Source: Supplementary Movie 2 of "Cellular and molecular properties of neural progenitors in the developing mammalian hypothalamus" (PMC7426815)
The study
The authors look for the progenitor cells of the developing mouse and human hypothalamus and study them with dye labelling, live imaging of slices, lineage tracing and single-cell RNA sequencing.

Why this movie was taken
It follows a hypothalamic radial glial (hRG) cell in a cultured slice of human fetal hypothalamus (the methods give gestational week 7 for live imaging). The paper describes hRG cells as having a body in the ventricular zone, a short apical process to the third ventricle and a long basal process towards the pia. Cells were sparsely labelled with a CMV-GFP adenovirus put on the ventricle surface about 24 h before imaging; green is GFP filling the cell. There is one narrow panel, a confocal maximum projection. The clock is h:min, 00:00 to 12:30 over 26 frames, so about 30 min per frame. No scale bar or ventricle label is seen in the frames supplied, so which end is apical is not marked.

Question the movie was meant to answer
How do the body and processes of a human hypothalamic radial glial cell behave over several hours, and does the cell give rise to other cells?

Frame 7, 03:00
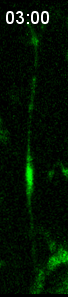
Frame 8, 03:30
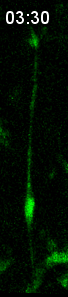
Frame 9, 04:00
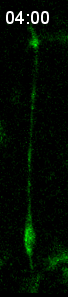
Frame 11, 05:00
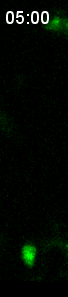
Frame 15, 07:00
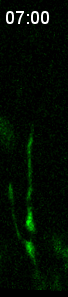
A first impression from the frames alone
The basal fibre collapses from its far end before the cell has rounded, then a process reappears along the same line. Seen: the fibre runs to and past the varicosity at 04:00. At 04:30 it ends nearer the body in a thick swollen tip while the body is still tapered. At 05:00 it is undetectable, and at 05:30 only a short stretch is present. Nearly all the visible length, several body lengths, is lost in the half hour to 05:00. Loss therefore starts distally and before full rounding, unlike GFP draining evenly from a retained thread. Known: human forebrain neuroepithelial cells retract and regrow this process at division, while radial glia keep it (PMC5290330). Inference: this early hypothalamic progenitor may still divide in the neuroepithelial manner. A thinned fibre with a retreating bolus of cytoplasm remains possible, and 05:00 is a dim frame.

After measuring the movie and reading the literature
Dividing human hypothalamic progenitor may withdraw its fibre
In one filmed cell from early human fetal hypothalamus, the long outer fibre shortened from its far end and vanished from view just before the cell divided, and new processes then grew out slowly, resembling what is known for early cells of the human cerebral cortex.

This rests on one cell and one division (1 of 1 human ventricular divisions available), filmed every 30 min with a cytoplasmic label. The decisive tests, a membrane label, faster frames, the z-stack and the pial endfoot, cannot be run on this file.

What is seen. The cell body moves down to the ventricle, which Fig. 2b places at the lower end, so the fibre in question is basal. At 04:00 it runs past a bright varicosity. At 04:30 that site is at background and nearly the same amount of GFP has appeared just nearer the body (11,250 counts lost, 12,250 gained). The new tip is bright but only slightly wider. The body is still elongated, though already shortening. At 05:00 it is round. No fibre is found along the far part of the old line; near the body a signal of about 3-5% of the earlier fibre sits just above null, so a faint trace there is not excluded. The frame is dim, and the realistic detection limit is about 10%. From 05:30 a process grows along the old line, quickly and then slowly. Averaged later frames show nothing beyond its tip at 5% of the earlier brightness, and after 7 h it has not reached the old end.

What it may mean. Human telencephalic neuroepithelial cells pull in and regrow this fibre at division (40 of 40 cells), whereas radial glia keep a thinned, nearly invisible one that re-expands along its length (PMC5290330). Inward transfer, lack of far varicosities, a slow front and timing favour retraction, which I put at 65%. Re-use of the old line, the weak signal near the body, a tip that brightened rather than thinned, and the unobserved half hour count against it; a retained thread is 25%. Loss from the imaged depth or injury are less likely.

Comparison. In Movie 4, a mouse mantle-zone cell (Supplementary Fig. 2b), the fibre falls to about 13-33%, its far arm stays, and it refills within 15-30 min. Such thinning would have been detected in the human cell. Species and cell type differ, so this is a contrast, not a control. None of five other movies repeats the event, and none shows another human ventricular division.

Status. The source paper shows the fibreless cell in Fig. 2b without comment and omits 04:30. The behaviour is known from human telencephalon; what is left is one hypothalamic example at about GW7. Nothing here shows that hypothalamic radial glia in general divide this way.

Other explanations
(a) Retained fibre thinned below detection, with the bolus as cytoplasm streaming inward, then slow refilling (radial-glia mode): about 25%. For: same line re-used; weak proximal signal at 05:00; dim frame; PMC5290330 reports thinned RG fibres nearly undetectable, with cytoplasm streaming to the soma. Against: those keep varicosities and re-expand along their whole length after division; here none is seen at 5-10% and the far part is still empty 7 h later.
(b) Fibre left the imaged depth or the slice moved: about 7%. For: registration border jumps 12 px at 05:00; no z-stack. Against: body stays sharp, blob persists, new process lies on the same line.
(c) Damage or severing: about 3%. Against: division and outgrowth proceed.
(d) Display gain alone: under 1% (injection).

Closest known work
PMC5290330 (opened): human forebrain GW8-10 slices, 40 of 40 neuroepithelial cells, frames every 4-6 min, and organoids. Same: GFP adenovirus, fibre pulled from the basal side around rounding, gone by cytokinesis, both daughters regrow. Differs: telencephalon; fibre thins while shortening; regrowth often off the old line; radial-glia divisions keep a thinned fibre. Left as new: one hypothalamic cell at about GW7, with a bright retreating tip and regrowth on the old line. PMC7426815 (source, opened): shows it, does not report it. PMC9895379 (opened at keyword passages): no mitotic fibre retraction in those passages. PMC8054913 (abstract only): organoid neuroepithelial-to-radial-glia shape change; not a test of this.

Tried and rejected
Dim-frame artefact: rejected by injection. Uniform drain or bleaching: rejected, signal rises inward as it falls at the far end. Blank or spliced frame: rejected, frame correlations 0.59 and 0.64. The sister's process as proof of the neuroepithelial mode: rejected, radial-glia divisions also give the other daughter a new fibre. Automated tip of the left process: failed (always the search limit or unstable), so that process rests on viewing. Pial detachment: not testable. Searches found no direct hypothalamic or diencephalic report, but cover only titles and abstracts of open papers.

